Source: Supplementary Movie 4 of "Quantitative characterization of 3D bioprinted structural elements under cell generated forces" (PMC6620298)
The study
The authors 3D print thin beams made of living cells mixed with collagen-1 into a culture medium of packed, jammed polyacrylamide microgels, which supports the beams and can yield. They vary the collagen concentration, cell density, beam size and microgel stiffness and yield stress, and ask how forces generated by the cells act on the beams.

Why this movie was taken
It shows one combination of beam and medium properties. The beam contains mouse NIH-3T3 fibroblasts in 2 mg/mL collagen-1, printed into microgel with a yield stress of 0.75 Pa. The cells are dyed with CellTracker Green (CMFDA), so green shows where the cells are; no separate label is described for the collagen or the microgel, which appear dark. Confocal microscopy, single panel, with the beam lying horizontally. The file opens with a text card. Elapsed time is printed in hours (17.0 hr in the last frame); the frame interval is not stated. Scale bar 1000 µm.

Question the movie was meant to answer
Does the shape, size or continuity of the beam change over the hours of imaging under these conditions, and if so, how and where?

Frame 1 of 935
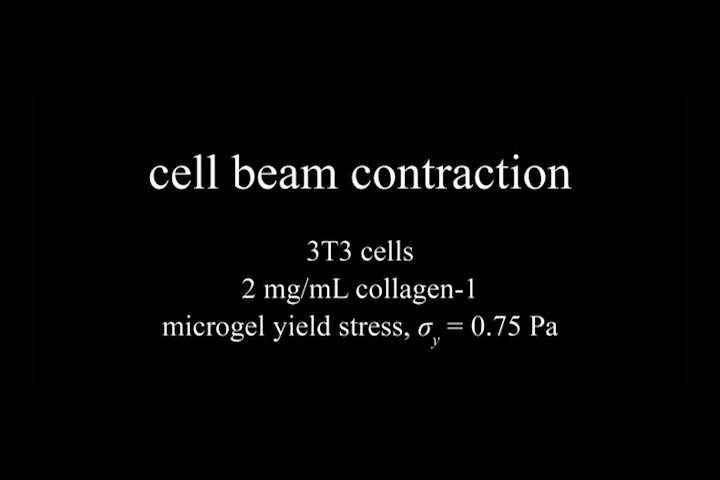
The system is a miniature tissue: NIH-3T3 fibroblasts suspended in a printed beam of 2 mg/mL collagen-1, held in a packed microgel medium. In other collagen gels, fibroblasts bind fibrils through integrins such as α2β1, spread, extend protrusions and pull with actomyosin. Their traction draws fibrils together, expels fluid from the network and compacts it over hours, much as fibroblasts do when they contract a wound bed. Because the cells are linked through shared collagen, many small pulls can add up to tension along the whole beam.

The microgel provides the opposing mechanics. Below its yield stress it acts as a weak elastic solid; above it, the packed particles rearrange and flow. At 0.75 Pa, it should yield to modest stress, so the beam may be able to shorten axially, although it could instead buckle, thin or break, depending on how traction, collagen stiffness and support balance. The experiment tests which outcome prevails, with CellTracker Green reporting where the cells, though not the collagen, go.

This frame is only the card naming "cell beam contraction" and the conditions, so no cells are visible yet and their starting state cannot be judged. The title announces contraction, but the movie has still to show it.

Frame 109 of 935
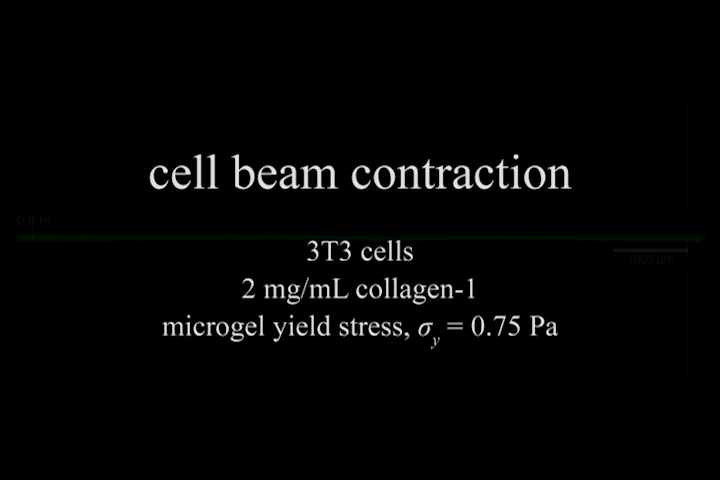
The fibroblasts begin as one continuous, nearly straight strand, the starting shape against which any contraction can be judged. CellTracker Green signal is just emerging beneath the fading card, with the clock at 0.0 hr. By the scale bar, the cell-filled strand is roughly 9 mm long and on the order of 100 µm wide, with no obvious break or buckle. The microgel is therefore holding this very slender beam in place at the outset. Its dimness comes from the fade-in and says nothing about cell number or health.

At this stage the cells have probably had little time to spread and grip the collagen fibrils, so collective tension should still be low, although individual cells cannot be resolved here. Such slenderness matters: compression along the beam could bend it easily, while uneven tension could thin or break it. No biological change has been shown yet.

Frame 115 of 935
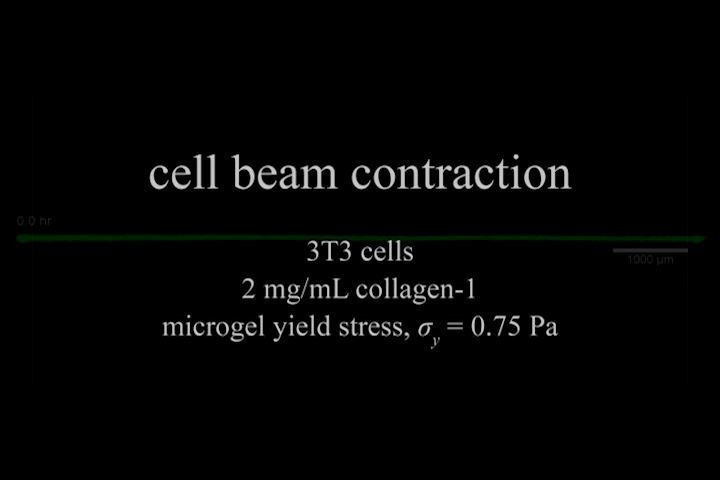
The fibroblast strand has not changed: the clock still reads 0.0 hr, and the stronger CellTracker Green signal comes from the fade-in, not from dye uptake or cell growth. The clearer view supports the earlier reading of a continuous, nearly straight beam. Its ends look slightly fuller than its middle, probably because more cell-collagen mix was deposited where printing started and stopped, so these bulges should not be taken as early contraction.

Both ends appear free in the microgel, with no visible anchor. If the cells pull the beam shorter, the ends should therefore move inward most, while the middle stays nearly still. The microgel would resist by shear along the beam's surface, and that resistance adds up from each end toward the middle. Even a weak medium could thus oppose shortening of such a long, thin beam substantially. Inward movement of the ends will be the key sign to watch for.

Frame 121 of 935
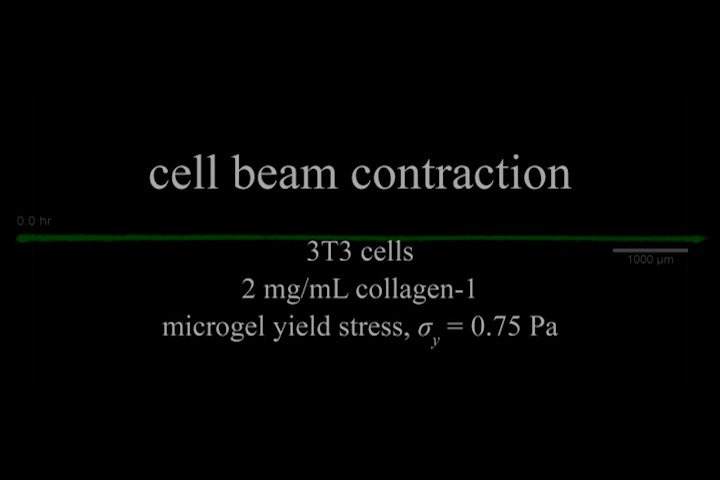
The fibroblast beam is still at its starting state: the clock remains at 0.0 hr, and both ends, the length and the straight course are unchanged. The stronger CellTracker Green signal is still the fade-in, so it says nothing about contraction or cell density.

The brighter view does show that the dyed cells form an unbroken band through the middle of the beam, with no cell-free gap at this resolution. Continuity matters because tension can pass along the beam only if cells and collagen stay mechanically connected. The dye cannot show whether the collagen between the cells is equally continuous, though that is likely in a freshly printed beam. The middle varies slightly in width, probably from printing, and any narrower stretch would carry higher stress for the same tension, making it a plausible place for later thinning.

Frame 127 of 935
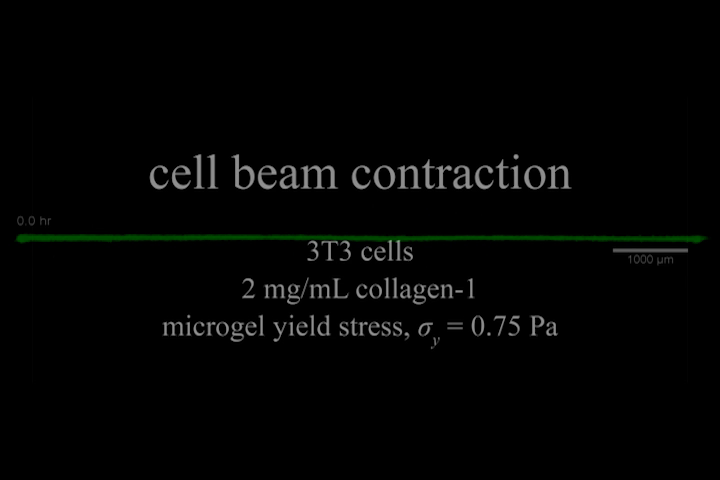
The fibroblast beam has not changed: the clock still reads 0.0 hr, and its ends, width and straight course match the previous frame. The CellTracker Green signal is still rising only because of the fade-in, so contraction cannot yet be judged.

The starting dimensions do allow a rough estimate of what the cells must overcome. If the microgel yields along the whole surface of a free beam about 9 mm long and 100 µm wide, drag at 0.75 Pa would build to roughly 100 Pa of tensile stress across the middle, falling to near zero at the ends. That is comparable to the stiffness often measured for soft collagen gels, so a medium this weak could still matter. The cells near the ends face the least accumulated resistance, so shortening would probably begin there.

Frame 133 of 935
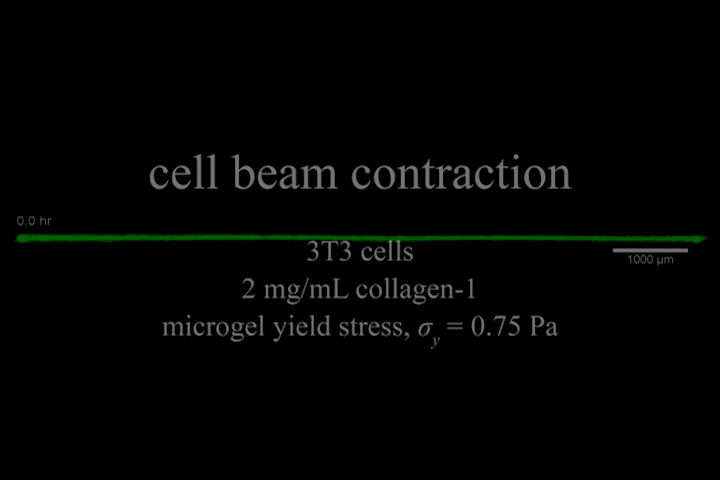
The fibroblast beam has not changed: the clock still reads 0.0 hr, the ends are in the same place, and the slightly uneven lower edge near the middle keeps the same outline. The CellTracker Green signal rises uniformly as the title card fades, so it reports no gain in cells and no compaction of the gel.

That uneven edge probably reflects how the cell-collagen mix was laid down. It gives a baseline for later: if the cells compact the collagen sideways, the beam should narrow, whereas shortening along its length should bring the ends inward. Bending would need something more. Uniform contraction against drag puts a free beam in tension, so a bend would suggest uneven pulling across its width or compression from the surrounding microgel. None of these has begun visibly.

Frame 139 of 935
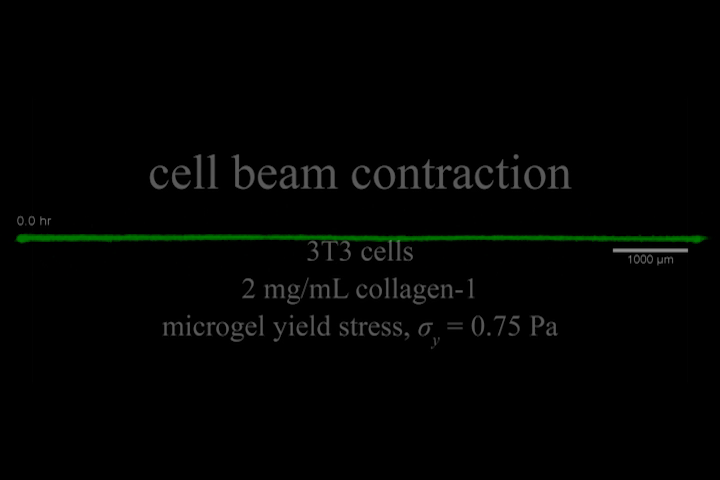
The fibroblast beam has not changed: the clock still reads 0.0 hr, and the ends, width and uneven stretch near the middle all keep their outline. The CellTracker Green signal is still brightening evenly along the strand because of the fade-in, so there is no sign yet of cells pulling together.

How the dye behaves will matter once time advances. CMFDA is trapped inside living cells after esterases cleave it and it reacts with thiols, and it is shared between daughters at division rather than remade. Division alone should therefore not raise the beam's total signal. If the beam later brightens locally while shrinking, closer packing of the same dyed cells would be the likeliest reason. Dimming would be harder to read, since bleaching, dye loss and cell death could all cause it, so position and outline will be safer evidence of contraction than brightness.

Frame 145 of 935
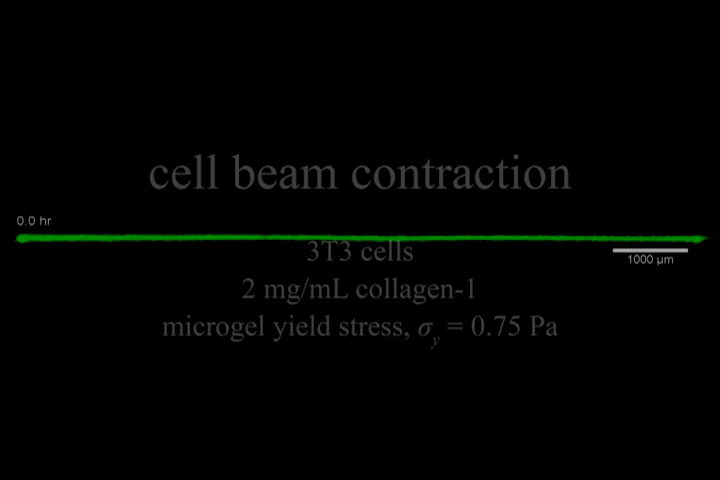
The fibroblast beam has not changed: the clock still reads 0.0 hr, both ends and the uneven stretch near the middle hold their place, and the even rise in CellTracker Green is still the fade-in. Contraction therefore still has no evidence for or against it.

Nearly all the dyed cells lie within the strand, with no obvious scatter into the surrounding microgel, so the printed material has kept its cells together. Unmodified polyacrylamide offers cells little to adhere to, so the fibroblasts probably grip only collagen and one another. If so, their pull would reach the microgel indirectly, through movement of the beam's surface, and the microgel would resist as a surrounding material and not as something the cells hold. It would also make outward migration unlikely, so a later change in the strand's outline would more probably mean that the beam itself had deformed.

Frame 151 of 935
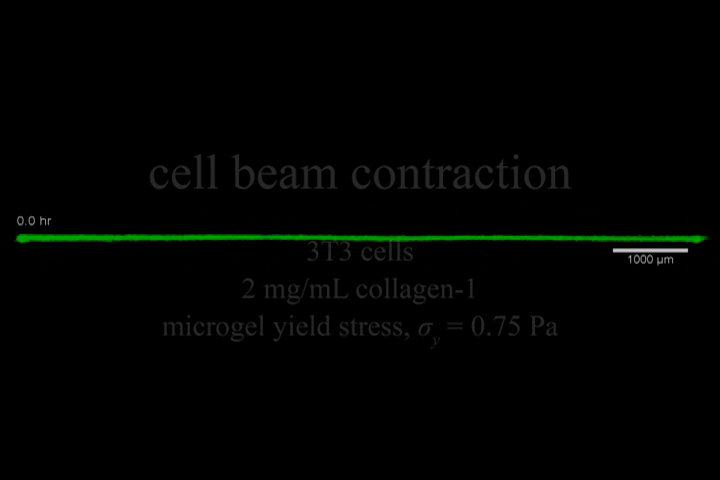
The fibroblast beam has not changed: the clock still reads 0.0 hr, and its ends, straight course and uneven middle all keep their outline while CellTracker Green continues to rise evenly with the fade-in. Any tension the cells already exert is not yet visible as shortening, narrowing or bending.

The two ends do differ in shape, which matters for measuring contraction later. One is blunt, while the other narrows to a faint tip beyond its bulge, probably drawn out as the printing needle left. That tip seems to hold little dyed material, so its cells may pull weakly and its signal could be lost without real shortening. The bulges inside both ends are therefore the safer landmarks: if both move toward the middle, the fibroblasts are shortening the beam, whereas loss of the tip alone would not show that.

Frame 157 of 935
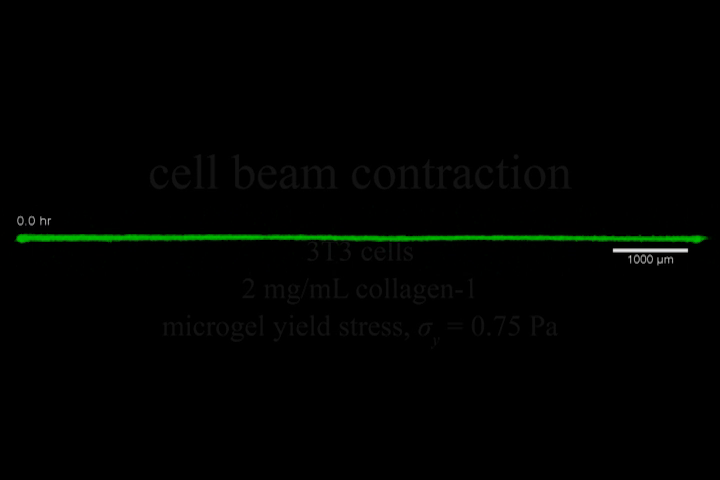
The fibroblast beam has not changed: the clock still reads 0.0 hr, and its ends, width and course are the same. CellTracker Green is still brightening evenly with the fade-in.

Small bumps of dyed material along the beam's surface near the tapered end also keep their positions. At roughly 20–30 µm, they could be one or a few rounded fibroblasts sitting at the collagen–microgel boundary, though this resolution cannot confirm it. They are unlikely to be spreading protrusions, since no time has passed on the clock. If they stay recognisable, their spacing could show where the beam contracts: bumps drawing closer would mean local shortening, whereas bumps moving together with unchanged spacing would mean that stretch is being pulled along by contraction elsewhere.

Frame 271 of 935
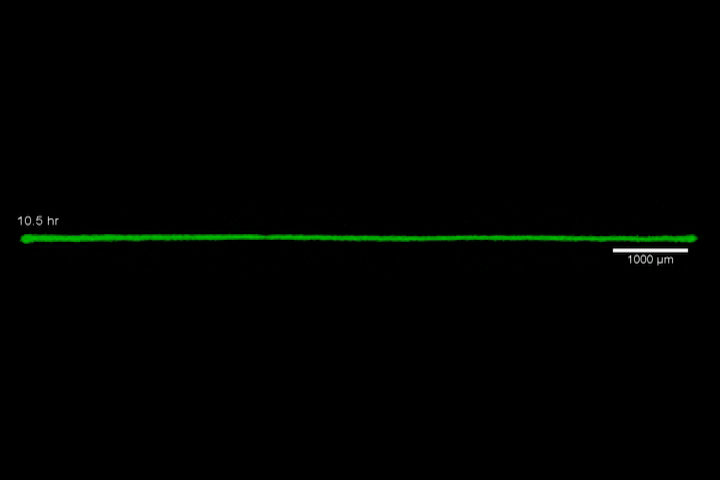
The fibroblasts have begun to shorten the beam from its ends, after a lag of several hours. The end bulges hold nearly still until about 6 hr and then move inward, at first slowly and a little faster from 8.5 to 10.5 hr: by roughly 90 µm at the tapered end and 70 µm at the blunt one. That is about 2% of the length. The faint tip has also drawn in or lost signal, so it is not counted.

The lag may cover cells spreading, gripping fibrils and building actomyosin tension until it exceeds the microgel's resistance near the ends. Spreading time alone is not a sufficient explanation, because a companion beam of the same cells and collagen in another microgel is already shorter by 1 hr.

Surface bumps roughly 0.75 mm inside the tapered end move only about half as far as its bulge, and inward motion fades to nothing roughly 1.5 mm from each end. The terminal stretches are therefore compacting locally, as expected if drag builds toward the middle, while the central 5–6 mm stays continuous, nearly straight and in place, possibly tense. Slight overall dimming of CellTracker Green, probably bleaching or dye loss, does not suggest tighter packing.

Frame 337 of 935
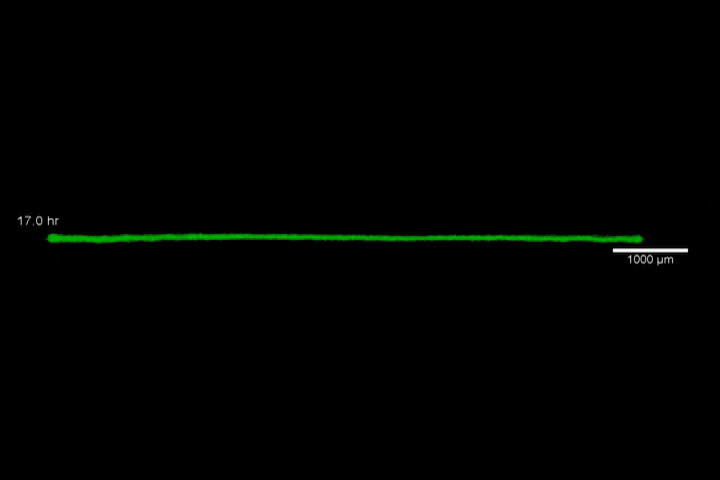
The fibroblasts are now shortening the whole beam substantially: it goes from about 9.0 mm at 10.5 hr to 7.9 mm at 17.0 hr, close to 13% below its starting length, without breaking. The pull speeds up progressively, from under 0.1 mm/h before 12 hr to near 0.2 mm/h from 14 hr on. Rising actomyosin tension has probably pushed more of the surrounding microgel past its yield stress, so a greater length can slide.

The tapered end travels 0.65–0.7 mm and the blunt end about half that. The reason is visible in the strand: material about 3 mm from the blunt end, a third of the way along, hardly moves, and both arms slide toward it with a similar fractional shortening of about 13%. The longer arm simply carries its end farther. Because that stretch stays in place while both sides move, drift of the whole beam is an unlikely cause. The blunt third is the thicker part, so greater drag per length there may help place the still point off-centre.

Compaction now reaches well beyond the terminal stretches, yet stays weakest near the beam's geometric middle, as accumulated drag predicts. The strand does not thin; it becomes slightly wider where it shortens most. Faint bends grow near the ends, so slight bending accompanies a mainly axial contraction.

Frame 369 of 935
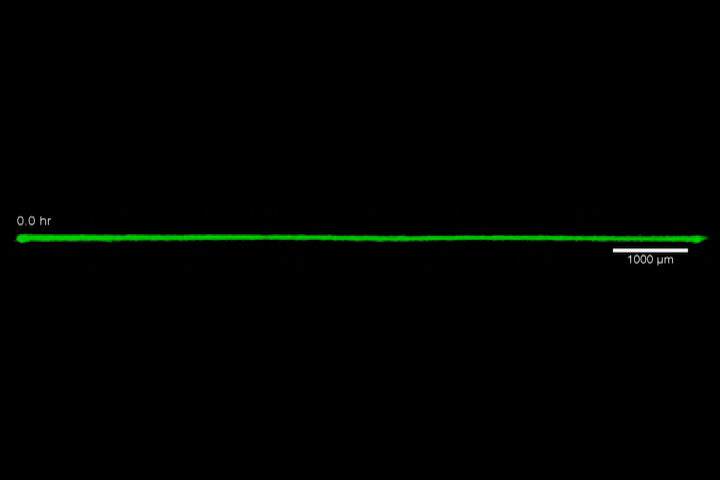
The fibroblasts have not relaxed and the beam has not re-extended. The clock is back at 0.0 hr, with the same tapered tip, bulges and uneven middle, so the recording is simply replaying from its start. The return of strong CellTracker Green is likewise no dye recovery.

Seeing start and end side by side does sharpen the reading. By 17 hr the cells have shortened the beam without narrowing it: its average visible width is about 6–8% greater than at the start, with the clearest gains near the tapered end and between the blunt end and the middle. That is about what a 13% shortening at constant volume would require, so the cell-filled strand probably gets shorter and fatter with little net loss of volume. Contraction is thus mainly axial, and there is no sign that fluid leaves the beam in bulk, though the gain is only a few micrometres and depth is not seen.

If volume is conserved, the dye should keep its concentration and its total, yet the whole strand's signal falls by roughly a fifth. Bleaching or dye loss is the likeliest reason.

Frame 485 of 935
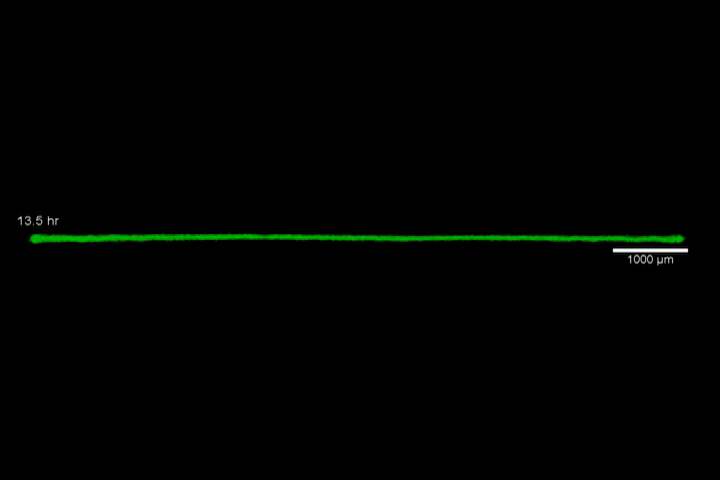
The replay shows the fibroblasts repeating the same contraction, not an independent trial, but the closer sampling shows how it spreads inward. The faint tip draws in first, between about 2 and 8.5 hr, probably because its cells face almost no accumulated drag, though fading dye could contribute. The adjoining bulge moves little until about 6.5 hr. By 13.5 hr inward motion can be followed to roughly 3 mm from the tapered end and 2 mm from the blunt end, about twice as deep as at 10.5 hr, so a longer stretch of beam is probably sliding through yielded microgel. Material about a third of the way from the blunt end still holds its place.

Shortening averages about 0.05 mm/h from 8.5 to 11 hr and 0.1 mm/h from 11 to 13.5 hr. The beam has then lost roughly 5% of its length, without a gap. The rate therefore roughly doubles, fitting a gradual rise in collective actomyosin tension better than abrupt release. CellTracker Green dims mostly before this shortening, which supports bleaching or dye loss as the cause.

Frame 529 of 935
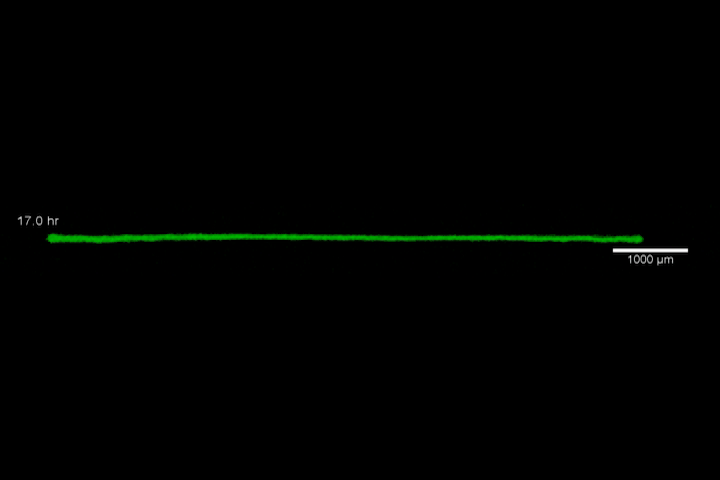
The fibroblasts are now contracting the beam at a nearly constant rate, shortening it by 0.7–0.8 mm in 3.5 hr, from roughly 8.7 to 7.95 mm, with no gap. This supports the earlier figure near 0.2 mm/h and shows no clear plateau before the clock reaches 17.0 hr, so the cells had probably not reached force balance when recording stopped. A sudden jump of the tapered end between 13.5 and 14.0 hr is no burst of pulling: its bulge appears doubled at 13.5 hr, so about 80 µm of the jump is probably a join between image tiles.

Once packed microgel yields, its resistance depends only weakly on sliding speed. The steady pace may therefore be set mainly by how fast actomyosin pulls and the collagen network rearranges.

The tapered end moves about 0.5 mm and the blunt end 0.23 mm. A shallow dip about 0.7 mm inside the blunt end moves inward almost as far as that end, so most of this terminal stretch is being towed by contraction farther in. The gentle waves near the ends grow slightly, perhaps from uneven pulling or existing curves being compressed lengthwise. They are small beside the beam's width, but a companion beam that the authors describe as buckling is rippled by a similar amount at true scale, so slight buckling cannot be ruled out.

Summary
Fibroblasts in a collagen-1 beam act as a miniature contractile tissue. From other work, cells grip fibrils through integrins and pull with actomyosin, so shared collagen adds their small pulls into tension along the beam. The jammed microgel resists until it yields, and drag on a free beam accumulates from the ends toward the middle.

At 0.0 hr the dyed cells form one continuous, nearly straight strand about 9 mm long. The faint tip at the tapered end fades or draws in first, but the end bulges barely move until about 6 hr. They then move inward, by about 2% of the length by 10.5 hr, when only the outer 1.5 mm or so at each end is moving. Motion then spreads inward and shortening accelerates, reaching about 5% by 13.5 hr, then holding near 0.2 mm/h. At 17.0 hr the beam is about 7.9 mm long, without a gap or clear plateau. Later passes replay the same recording.

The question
Yes: the beam changes mainly in length, shortening by about 13% over 17 hr through inward movement of both ends. The tapered end moves nearly twice as far as the blunt one, toward a stretch about a third of the way from the blunt end that stays in place. The strand stays continuous and becomes slightly wider, by about 6–8%. Gentle waves grow near the ends, so contraction is mainly axial with slight bending.

The movie answers clearly for length and continuity, but only partly for size: the widening is a few micrometres, depth and out-of-plane bending cannot be judged, and the dye does not show collagen. Frames 127–145 show the start, frame 271 early shortening, and frames 337 and 529 the same endpoint.

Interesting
The ends travel unequally because the still point is off-centre; both arms shorten by a similar fraction. A still central stretch makes drift of the whole beam unlikely. The thicker blunt third may carry more drag, or cell density, traction or microgel resistance may differ. I am confident of the off-centre still point, but not its cause. Tracking beads in the beam and microgel, and reversing the print direction, would help separate these.

Contraction starts late, spreads from the ends and accelerates. Tension may need to build until more of the microgel yields, although slow collagen remodelling could also set the timing. A companion beam of the same cells, collagen and similar width, in another microgel, is already shorter by 1 hr and loses nearly 40% by 18.5 hr, so the lag is not a fixed property of these cells; the microgel, cell density or delay before imaging may set it. I am fairly sure of the timing and unsure of the mechanism. Blebbistatin added before or during shortening would test the need for myosin, and varying yield stress alone would test the threshold.

The beam shortens without narrowing. Its slight widening is close to what constant volume requires, so inward-drawn material probably thickens the strand and little fluid need leave it. Confidence is moderate for widening and low for volume. High-resolution three-dimensional imaging of labelled collagen and cells could measure volume and fibril alignment.

